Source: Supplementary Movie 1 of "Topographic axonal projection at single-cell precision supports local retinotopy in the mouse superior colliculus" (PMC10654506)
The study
The authors use in vivo two-photon calcium imaging in awake, head-fixed adult female mice to map the axon terminals of retinal ganglion cells, and separately local neurons, in the superior colliculus, and compare their positions with their visual receptive fields.

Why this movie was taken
It is an example of the axon recordings. Wild-type C57BL/6J mice received an eye injection of AAV carrying axon-targeted GCaMP6s (hSyn promoter), so the signal comes from retinal ganglion cell axons and brightens when calcium rises. The colliculus is viewed through a cranial window, in a single plane 120–220 µm below its surface, while random black-and-white checkerboards (4 Hz) are shown. Single greyscale panel, about 0.57 by 0.57 mm (about 1.3 µm per pixel). Acquired at 15.4 Hz and averaged every 5 frames, so about 0.32 s per movie frame; 355 frames, about 2 min. Rigid motion correction only; some non-rigid motion remains. The bottom-right square, black or white, is an overlay, not tissue; its exact meaning is unsure. No printed clock or scale bar.

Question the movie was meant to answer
Does the axonal calcium signal change during visual stimulation, and if so where in the field, when, and with what spatial extent?

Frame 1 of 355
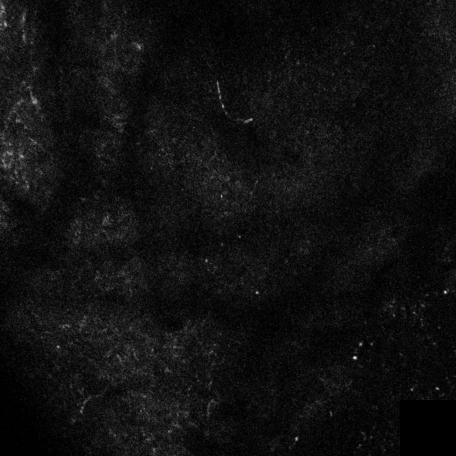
Retinal ganglion cells send their axons out of the eye to the superior colliculus, where they branch into terminal arbors studded with boutons. Known anatomy says that neighbouring ganglion cells project to neighbouring collicular sites, forming a map of visual space. When spikes reach a bouton, voltage-gated calcium channels open and the calcium entry triggers glutamate release onto collicular neurons. GCaMP6s in these axons brightens as it binds that calcium, but its decay takes about a second or more, so it will blur together responses to several 4 Hz checkerboards. Because each checkerboard contrast pattern should drive ON and OFF ganglion cells at different retinal positions, the experiment asks which terminals respond, and how precisely their positions follow their receptive fields.

Most of the labelled arbor is dim here, consistent with low calcium, though one frame cannot separate rest from weak activity or sparse expression. One axon runs in plane as a thin, curved, beaded process roughly 70 µm long; isolated bright puncta are probably boutons or axons crossing the plane. Fine, unresolved terminals probably produce the hazy patches, while the dark bands between them may be vessel shadows. Bright spots could reflect active calcium entry or simply strong indicator expression; only changes over time will tell.

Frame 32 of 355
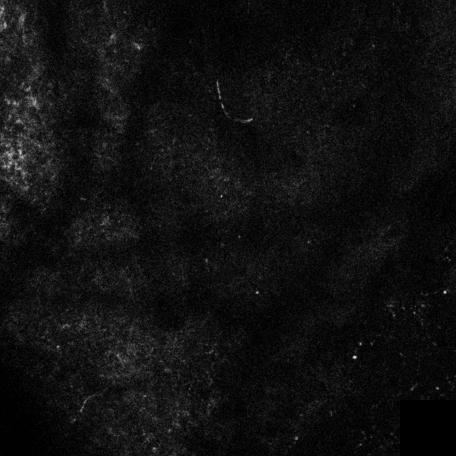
Ganglion cell terminals near one edge of the field have just raised their calcium together, the first clear activity here. Their dense patch stays near or slightly below its starting brightness for about 8 s, climbs by roughly a third within about 1 s, and has now held that level for about a second. Many puncta and the haze between them light up over a band about 65 µm wide and at least 240 µm long, cut off by the field edge. That fast rise fits a spike burst opening calcium channels across many boutons, probably of several overlapping arbors whose ganglion cells view nearby visual space. Whether a checkerboard drove it is unknown, because the overlay square is black throughout.

Terminals just across the dark band lift too, by under a fifth, and then partly fall back, while the rest of the field barely changes. The curved axon dims for about a second as the patch rises and then recovers, so the tissue moved briefly, perhaps because the mouse did. The patch stays bright after that movement, which argues against movement as its only cause. An eye movement or a change in arousal could have accompanied it.

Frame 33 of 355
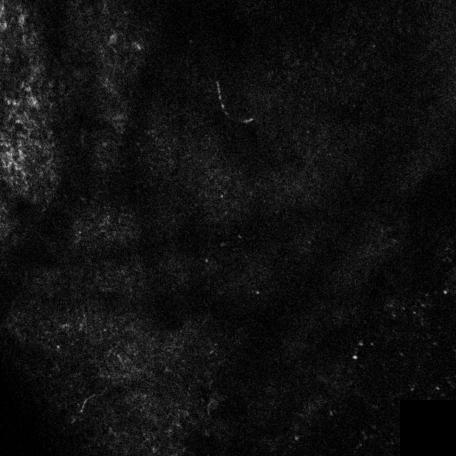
The active terminals hold their calcium signal high over this 0.3 s step. The dense patch at the edge of the field keeps about the same brightness, with its main clusters of puncta in the same places, and any filling-in toward its inner margin is no larger than frame-to-frame flicker. A plateau this short cannot separate continued firing from a finished burst, because GCaMP6s stays bright for a second or more after spikes stop. Terminals beyond the neighbouring dark band keep only their small earlier lift, so no new group of ganglion cells has clearly joined in.

The curved axon and the isolated bouton-like spots also keep their brightness within flicker, so the tissue has settled after its brief movement. The plateau is therefore unlikely to depend on a passing focus shift.

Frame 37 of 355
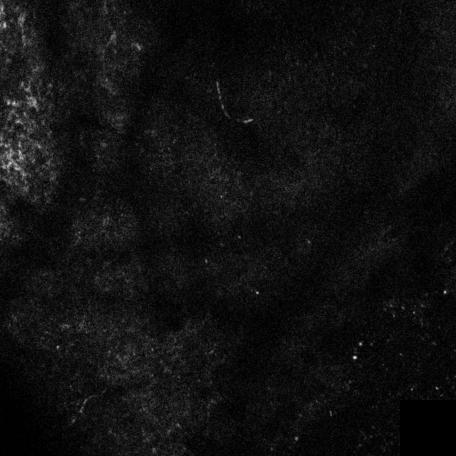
The active terminals keep their calcium signal high for another 1.3 s, or about 1.6 s since the note on frame 32. Their patch has not dimmed, and its main bouton clusters remain in place. After a single brief burst the GCaMP6s signal should have begun to decay, so these ganglion cells are probably still firing. A very strong burst leaving much residual calcium could also hold the signal up.

If the checkerboards are running, about five have been shown in this interval, yet the patch does not pulse with them. That is expected from a slow indicator, and also from ganglion cells driven by something steadier than the flicker. The overlay is black throughout, so stimulus timing remains unclear. Terminals across the dark band stay dim, and the activity does not spread.

The curved axon is unchanged, so the plateau is not a product of shifting focus.

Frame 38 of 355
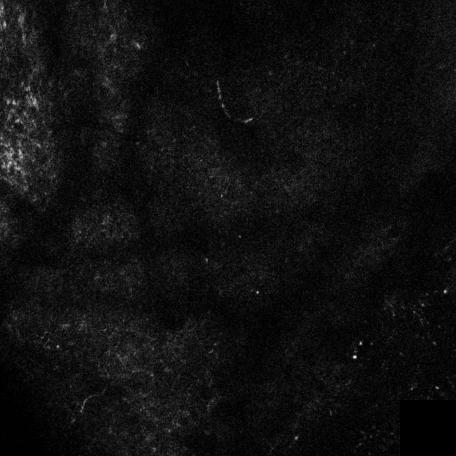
The active ganglion cell terminals begin to lose calcium in this 0.3 s step, about 1.9 s after the note on frame 32. Their patch drops by roughly a tenth, more than it has fluctuated during the plateau, with the upper puncta weakening slightly more than the densest lower bouton cluster. Firing has probably slowed in part of the group, so that pumps and exchangers start to outpace calcium entry. One step cannot tell a lasting decay from a brief dip. The longer plateau before it modestly favours continued firing over a single brief burst, though slow unbinding of calcium from GCaMP6s after a strong burst cannot be excluded.

Terminals beyond the dark band remain dim, so the responding group of arbors has not visibly grown. The curved axon dims slightly in the same step, so a small focus change may contribute.

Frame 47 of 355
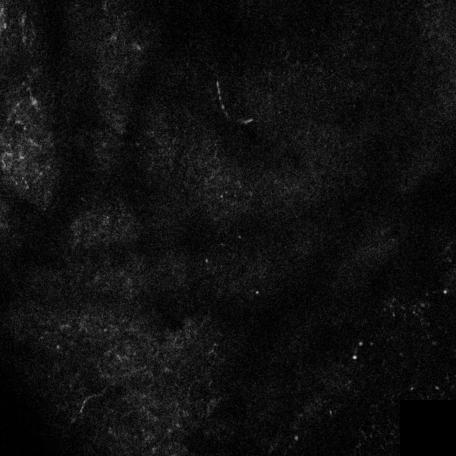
The active ganglion cell terminals return to low calcium, probably because firing has stopped and pumps and exchangers are clearing calcium from the boutons. Their patch pauses part-way down for about a second, then falls steadily over the next 1.6 s to its starting level or slightly below. The upper puncta and the lower cluster both complete the fall, and the strip just across the dark band loses its small lift as well. Only the lower half lifts again, slightly, in the last frame. The long plateau before this fall favours sustained or repeated firing over one brief burst.

About 1 s into the interval, haze at the opposite edge brightens by about a quarter within one step, and terminals in the lower patch rise by a tenth or more. One region therefore gains as another loses. An eye movement that shifts the retinal image could do this, as could separate spontaneous activity or arousal, because retinal boutons in the colliculus vary with arousal even in darkness (PMC7427318). The overlay stays black, and the curved axon flickers without a matching trend, so lost focus does not readily explain both changes.

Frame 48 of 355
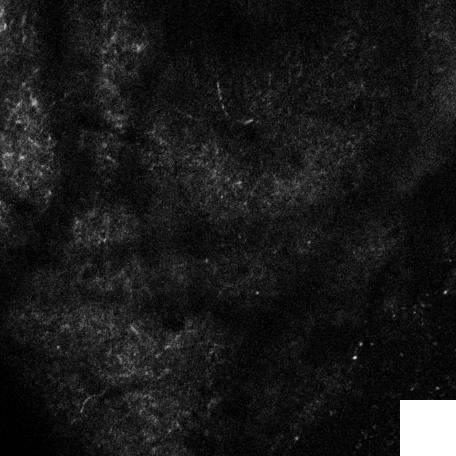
Many ganglion cell axons now raise their calcium together, probably a visual response: the overlay turns white in this frame, and terminals brighten across about 70% of the field within one 0.3 s step. If white marks the stimulus, checkerboard onset would change luminance and contrast at many retinal positions at once, driving ganglion cells with different receptive fields. Their spikes would open bouton calcium channels throughout the map, fast enough for GCaMP6s to rise about 1.3- to 1.8-fold in one averaged frame.

The rise is largest in the denser end of the central crescent. The patch at the edge re-brightens too, adding to a slight lift in its lower half one frame earlier, and puncta light up across the dark band. The dim bands between terminals gain in proportion, perhaps from out-of-focus axons, but the empty corner of the field and the brightest sparse boutons hardly change. That argues against stray light or a gain change. The curved axon gains under a fifth, part of it probably haze around it.

On this reading, the earlier patch activity preceded the checkerboards, so it was probably spontaneous or driven by something else.

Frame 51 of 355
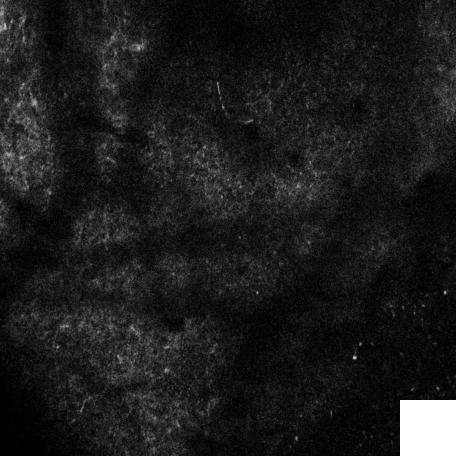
Ganglion cell terminals across much of the map keep their calcium raised, and most groups climb further over this second. The denser end of the central crescent gains about a fifth and the far edge nearly a third. The originally active edge patch climbs as well, mainly in its upper half, and the lower patch fills in. Continued spiking probably adds calcium faster than boutons clear it, with slow GCaMP6s binding smoothing the climb. The overlay stays white, so it does not flip with each 4 Hz checkerboard, which fits a stimulus-on marker but does not prove it.

The rise is mostly a fine-grained haze, as expected if many small, overlapping arbors are active together. Small dark holes stand out within it, probably unlabelled cell bodies or vessels in cross-section. The curved axon, the short axon segments in the lower patch and the brightest isolated boutons stay nearly steady, so the climb is not a change of focus.

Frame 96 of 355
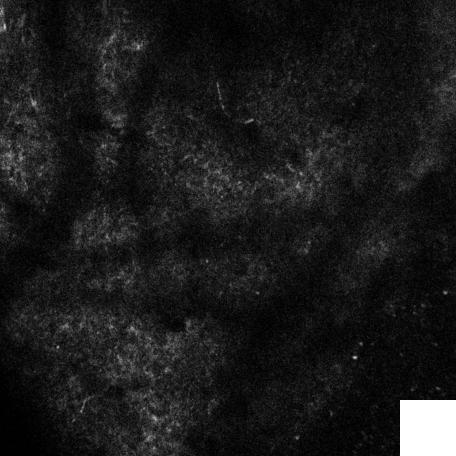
Ganglion cell terminals in the original edge patch hold high calcium for about 14 s of white overlay and then abruptly lose it, down by about a quarter in the last second and still falling. The sustained level fits steady drive from the changing checkerboards, smoothed by GCaMP6s. The sudden end suggests that this group lost its input at once, because the patch falls over its whole length.

The curved axon dims briefly just as the fall begins, so the tissue moved, probably because the mouse did. In head-fixed mice, spontaneous eye movements often follow attempted head turns (PMC8747496), so a gaze shift may have carried these receptive fields away from the stimulus. A change in arousal or local defocus could also contribute.

Other groups keep responding. The lower patch strengthens beside the dark hole about 5 s in and then eases over several seconds, while the strip below it fluctuates without a clear decline. The central crescent also fluctuates and is bright at the end. This argues against bleaching or a uniform gain drop.

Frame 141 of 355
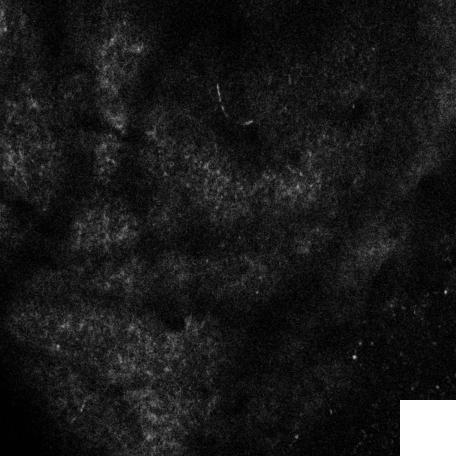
Ganglion cell terminals in the original edge patch finish losing their calcium within about a second and then stay quiet for the remaining 13 s, although the overlay stays white. They settle at or slightly below their level before the overlay changed, so the checkerboards no longer drive this group detectably. Its ganglion cells may now view a place off the stimulus, or arousal may have changed their output. Continued activity elsewhere argues against bleaching or general adaptation.

Two other groups roughly 300 µm apart peak at different moments. The central crescent, especially its denser end, is bright about 7.5 s in while the lower patch is relatively weak. About 2 s later the lower patch brightens in bouton clusters beside the dark hole and in the strip below, as the crescent dims. The crescent then recovers while the lower patch fades, and both end lower. Opposite changes argue against a shared gain or arousal signal and fit checkerboards suiting one retinal region, then another, although one such exchange does not establtrue alternation. The short axon beside the lower patch stays visible at the peak, making defocus an unlikely sole cause.

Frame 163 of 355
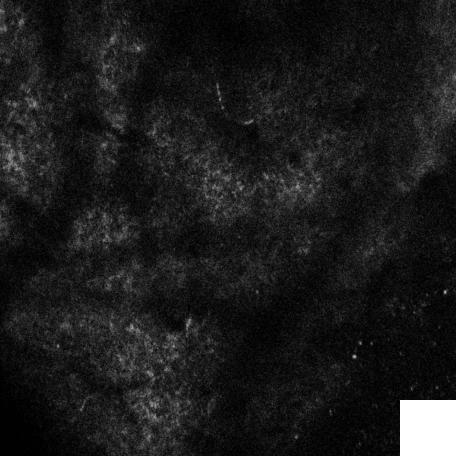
Ganglion cell terminals in the lower patch go through two rises in calcium over about 7 s of white overlay, so their inputs are probably driven repeatedly rather than continuously. Bouton clusters, most strongly in the strip below the dark hole, brighten about 2.3 s in, lose much of that signal within the next 1.3 s, stay low, then recover more moderately over the last 1–2 s. The recurring sites suggest that the same overlapping arbors respond again when a suitable checkerboard covers their receptive fields.

The central crescent dips midway too, and by the end brightens along with the lower patch, the original edge patch and the far edge. This weakens my earlier argument against a shared influence: arousal, eye movements or one checkerboard suiting several regions could align them. Nearby haze inside the far edge dims, however, so the rise is not uniform. A short process beside the dark hole brightens with the lower patch, but slight refocusing may contribute, since the curved axon again loses its middle.

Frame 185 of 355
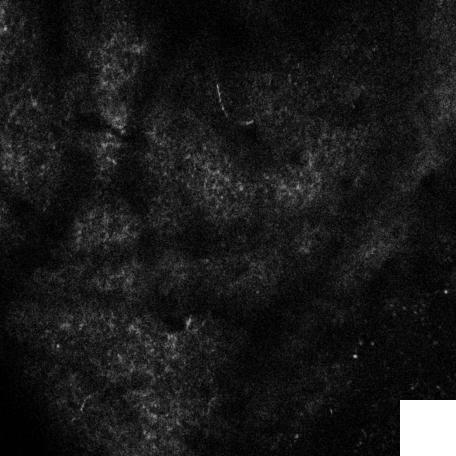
Ganglion cell terminals in the original edge patch fire one brief burst within these 7 s of white overlay and are otherwise quiet, so their drive returns only for a moment. Their calcium falls to its low level over the first 3.6 s, jumps by more than half within about 0.6 s across the same bouton clusters, and is almost gone 1.3 s later, roughly as fast as boutons and GCaMP6s should allow once spiking stops. The strip across the dark band does not share the burst.

The tissue moves immediately beforehand: sparse bright boutons and the curved axon dim sharply for about two frames and then recover. The mouse probably moved, and a brief gaze shift or a change in arousal may have come with it. The far edge, the lower patch and the crescent's denser end also peak within about a second of the burst. The far edge and part of the lower patch lead by a frame or more, and the crescent coincides with the burst. A shared behavioural event is therefore more likely here than a checkerboard that happened to suit one region.

The movement is over while the patch is still bright, so defocus alone cannot explain the burst.

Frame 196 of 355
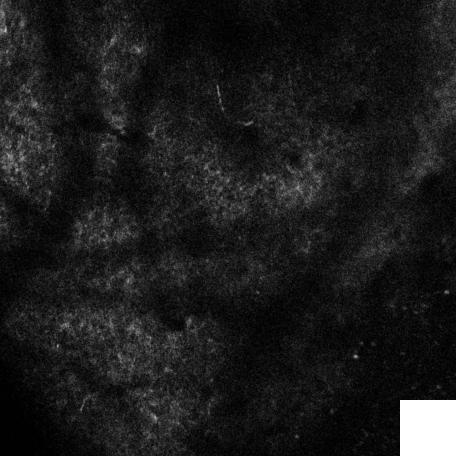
Ganglion cell terminals in the original edge patch begin another burst at the end of these 3.6 s, about 5–6 s after the last one. Their calcium stays low for roughly 2 s, the lower bouton cluster lifts slightly, and then boutons and haze brighten together along the whole patch within the last 0.6 s or so. A rise this fast fits renewed spiking across many overlapping arbors.

The strip across the dark band does not join and even dims a little, again pointing to input specific to this group. The crescent's denser end brightens over the last second, and so pairs with the edge patch as it did in the previous burst. One checkerboard may suit both regions, but two coincidences are weak evidence. In the lower patch, the activity moves from the strip toward broader haze beside the dark hole, perhaps because different arbors are now driven.

The large bouton-like spot is partly swamped but remains visible this time, favouring masking by bright neighbours over lost focus.

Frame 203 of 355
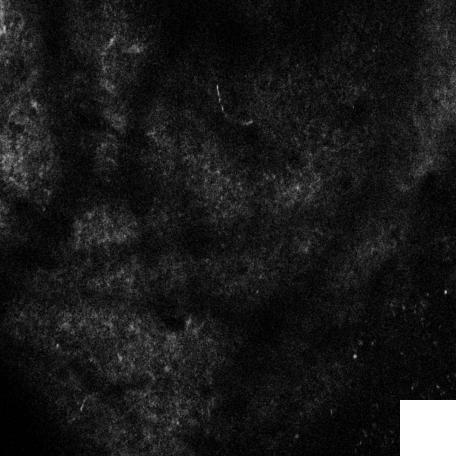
Ganglion cell terminals in the original edge patch keep their calcium high for about 1.6–2 s, then lose some of it at the end of this 2.3 s interval. The bouton clusters rise further for the first second or so, most clearly in the lower half, before dimming, and they still end far above their earlier quiet level. A plateau that long suggests several spike volleys rather than one, although slow GCaMP6s decay extends it.

The crescent's denser end weakens after the first second or so, while the edge patch is still bright. The two regions therefore may start together but do not stay locked, which weakens the idea that a shared input drives both.

In the last frame, however, the edge patch, the crescent's broader arm and the lower patch all drop together by about a tenth or more. The far edge and the curved axon do not fall, so a map-wide gain change or loss of focus is unlikely. A checkerboard that suits few of these regions, or a brief change in arousal, could do it. The large bouton-like spot stands out while its neighbours are still bright, so masking alone, which I favoured earlier, cannot explain its blurring.

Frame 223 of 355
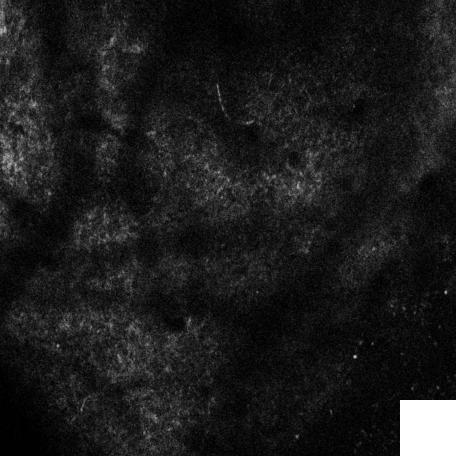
Ganglion cell terminals in the central crescent are driven repeatedly over these 6.5 s of white overlay, and its parts do not act as one unit. The denser end brightens by about 1 s, dims by 2 s, rebounds by about 3.3 s and stays fairly bright apart from a shallow dip. The broader arm strengthens briefly while the denser end is fading, is weak during the rebound, and brightens again over the last 2 s. Different sets of overlapping arbors, probably with neighbouring receptive fields, may therefore be recruited by different checkerboards.

The original edge patch stays in its high state throughout but fluctuates by about a tenth around it. It is strongest near 2–3 s, just as the denser end is weak, and both finish bright. This opposition fits separate drive better than a shared one. The lower patch beside the dark hole is also slightly stronger when the denser end dips, arguing against a global gain change. Small unlabelled holes stand out as crescent haze rises around them. The curved axon dims for only a frame or two near 6 s, so defocus is a minor contributor at most.

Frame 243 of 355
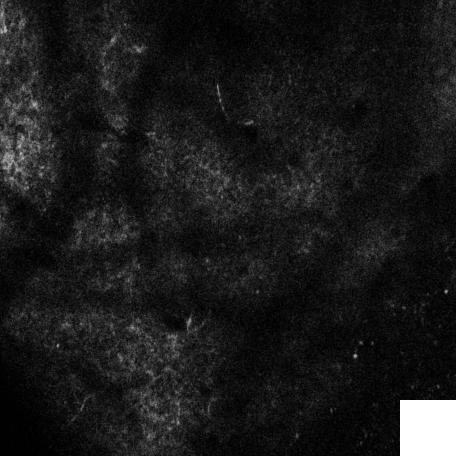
Ganglion cell terminals in the original edge patch stay in their high state through these 6.5 s of white overlay and step up by about 15% in the last frame, most strongly in the lower half. Before that step they only fluctuate, with small highs near 1.3 and 5.2 s, so their input is continuing rather than starting anew. The crescent's denser end does not join the step. It dims in the first second, recovers a little by about 3–4 s, and is near its lowest as the edge patch rises. This mismatch weakens a shared drive, and fits separate receptive fields that some checkerboards happen to suit together.

The lower patch stays fairly active, strengthening around 3–4 s in the strip and beside the dark hole before easing, so its arbors probably receive further drive. The far edge loses about a fifth of its signal over the interval, mostly in the last 2 s, so another group is losing drive as the edge patch gains.

The curved axon dims slightly, so small defocus may deepen the crescent's fall, but it would not readily explain the edge patch's simultaneous rise.

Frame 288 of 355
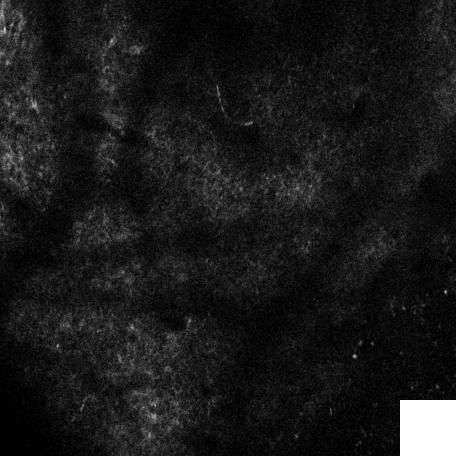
Ganglion cell terminals in the original edge patch stay strongly active over these 14.6 s of white overlay, easing only from a peak to a somewhat lower plateau. The patch holds its peak for about 2.5 s, loses nearly a fifth by 4 s, partly recovers near 7 s, and ends about a sixth below where it began. That end level is still more than half as bright again as the quiet level it kept for half a minute earlier, so its drive fluctuates rather than lapses.

Other groups fluctuate on their own schedules, which argues against bleaching or map-wide adaptation as the cause. The crescent's denser end weakens from about 7 s, recovers briefly near 12 s, dips sharply a second later and returns. In the lower patch, terminals in the strip are bright near 2.5 s, weaken, peak most strongly near 8 s, and flare again near 10 s, mostly together with those beside the dark hole. Overlapping arbors there are probably recruited in changing combinations as the checkerboards change.

The curved axon stays nearly steady throughout, so refocusing explains little of these changes.

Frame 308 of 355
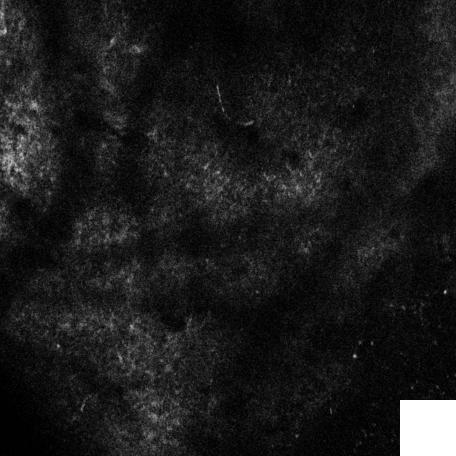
Ganglion cell terminals in several groups brighten together at the end of these 6.5 s of white overlay. In the original edge patch the rise is confined to the lower half, which gains about a quarter in the last second while the upper half stays level. The patch as a whole has stayed in its high state, with small highs near 3 and 5 s and dips near 4 and 6 s, so this is added drive to some of its arbors rather than a restart. The strip across the dark band stays weak.

The crescent's denser end fades to a low near 3.6 s, recovers by about 4.5 s, and is bright along with the broader arm at the end. The lower patch, weak near 4 s, also strengthens over the last 2 s, both in the strip and beside the dark hole. A checkerboard suiting several regions could align them, and so could a behavioural event. The curved axon and other fine structures dim for about a second shortly before, as when the tissue moves, and then recover. The rises follow that movement, so better focus is unlikely to explain them all, though arousal or a small eye movement could contribute.

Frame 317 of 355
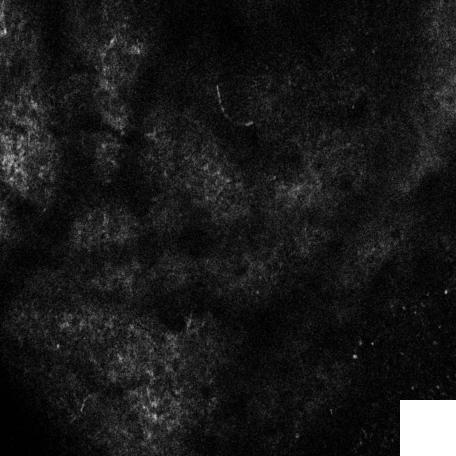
Ganglion cell terminals in the original edge patch are coming down from their peak over these 2.9 s of white overlay, but gradually and not to quiet. Their calcium stays fairly high for about 1.6 s, then eases. The upper half ends weakest, after a sharp drop in the last frame, and the lower bouton cluster is still fairly bright. An earlier burst here fell within about a second to the quiet level. This slower, partial decline therefore probably reflects tapering or continuing spikes in some arbors as well as GCaMP6s decay.

The crescent's broader arm fades from the start, while its denser end holds for about 1.3 s and then fades too, so different arbors supply the two. In the lower patch, terminals beside the dark hole strengthen near 1.6 s before easing, whereas those in the strip below change little. Drive therefore shifts among terminal groups rather than falling everywhere, as changing checkerboards could produce.

The curved axon keeps its brightness, so lost focus is unlikely to explain the fading.

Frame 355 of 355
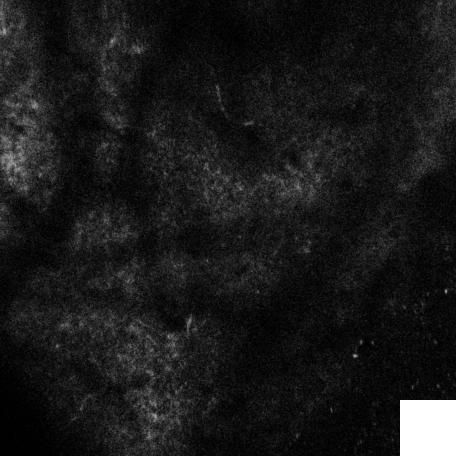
Ganglion cell terminals in the original edge patch stay in their high state to the end of these last 12.3 s of white overlay, with two modest peaks, so they can still be driven after nearly two minutes. Their patch creeps up over the first 2 s and peaks near 4 s, mainly through the upper half. It then eases to a shallow low near 10–11 s, and brightens again in the last second or so, mainly through the lower half. Different arbors within the patch are therefore probably recruited each time. The strip across the dark band stays weak.

The crescent strengthens along both arms near 6 s, while the edge patch is easing, weakens again, and its denser end finishes bright along with the patch. The lower patch peaks near 2 and 9 s, dips between, and recovers partly at the end. Separate retinal drive probably explains these mismatched peaks, though arousal or eye movements could add to the final joint rise.

The curved axon and fine structure degrade somewhat over the last second or so, so the tissue is moving again. Defocus may smooth the puncta but would not readily produce the rise.

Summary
Retinal ganglion cells carry the eye's output to boutons in the superior colliculus, where spikes open calcium channels and trigger glutamate release; GCaMP6s reports that calcium with a lag of about a second. For the first 15 s, with the overlay black, most terminals stayed dim. The exception was one edge patch, which brightened within about 1 s from 8 s, held for about 3 s and returned to its starting level by 14.5 s. At about 15.3 s the overlay turned white, and within one 0.3 s frame terminals across about 70% of the field brightened 1.3- to 1.8-fold; several groups climbed further over the next second. Activity continued to the end, at about 115 s, but unevenly. The edge patch behaved almost like a switch: high from 15 to 30 s, then quiet for about 32 s apart from small rises and one brief burst near 57 s, and high again from 63 s to the end. The central crescent and lower patch stayed responsive throughout and fluctuated largely independently of it and of each other. Overlapping arbors with neighbouring receptive fields, driven by changing checkerboards, probably explain the fluctuations; eye movements or arousal may explain the switching. The curved axon stayed nearly steady apart from brief tissue movements.

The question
Partly answered. Axonal calcium does change: it rises across much of the field when the overlay turns white (frames 47 to 48, growing by 51) and remains roughly 1.4- to 1.8-fold above the early level to the end in most groups. The strongest changes lie in the edge patch (about 65 by at least 240 µm, cut off by the field edge), the central crescent and the lower patch (roughly 150 µm active at a time), with weaker haze elsewhere. The edge patch is the exception, sitting near its early level from about frame 98 to 195 (compare 120 with 81 and 250). Linking the rise to the checkerboards rests on the overlay marking the stimulus, on a single onset and on no visible offset. Edge-patch activity before onset (frame 32) shows that not every rise needs it. Receptive fields cannot be read from this movie.

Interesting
First, the edge patch switched between two levels, before as well as during the white overlay. Some switches, at about 8 and 30 s and the burst at 57 s, came with a brief tissue movement, though the return at 63 s had little. A gaze shift could move these receptive fields on or off the stimulated region, since in head-fixed mice spontaneous eye movements often follow attempted head turns (PMC8747496). Arousal also changes retinal boutons in the colliculus, even in darkness (PMC7427318). The patch's fine texture is similar in both states and the neighbouring strip hardly changes, so focus alone is unlikely, although axial movement can alter bouton brightness in awake mice (PMC7318612). I am confident of the switching but not its cause; eye and running records with a structural second fluorophore would separate these.

Second, neighbouring terminal groups fluctuated at different times, sometimes in opposition, whereas the two parts of the lower patch tended to move together. This could reflect separate receptive fields or clustered ganglion cell types, although dark bands, perhaps vessel shadows, may exaggerate the borders. I am fairly confident the timing differs. Repeating an identical checkerboard sequence, mapping receptive fields bouton by bouton and imaging the vessels would test this.

Third, the curved axon and some of the brightest isolated boutons barely responded. They may belong to ganglion cells not driven by this stimulus, or hold so much indicator, or be so unhealthy, that calcium changes are hidden. I am fairly sure they are nearly steady but unsure why. Varied stimuli, a calcium-independent second fluorophore and weaker expression would help distinguish these.

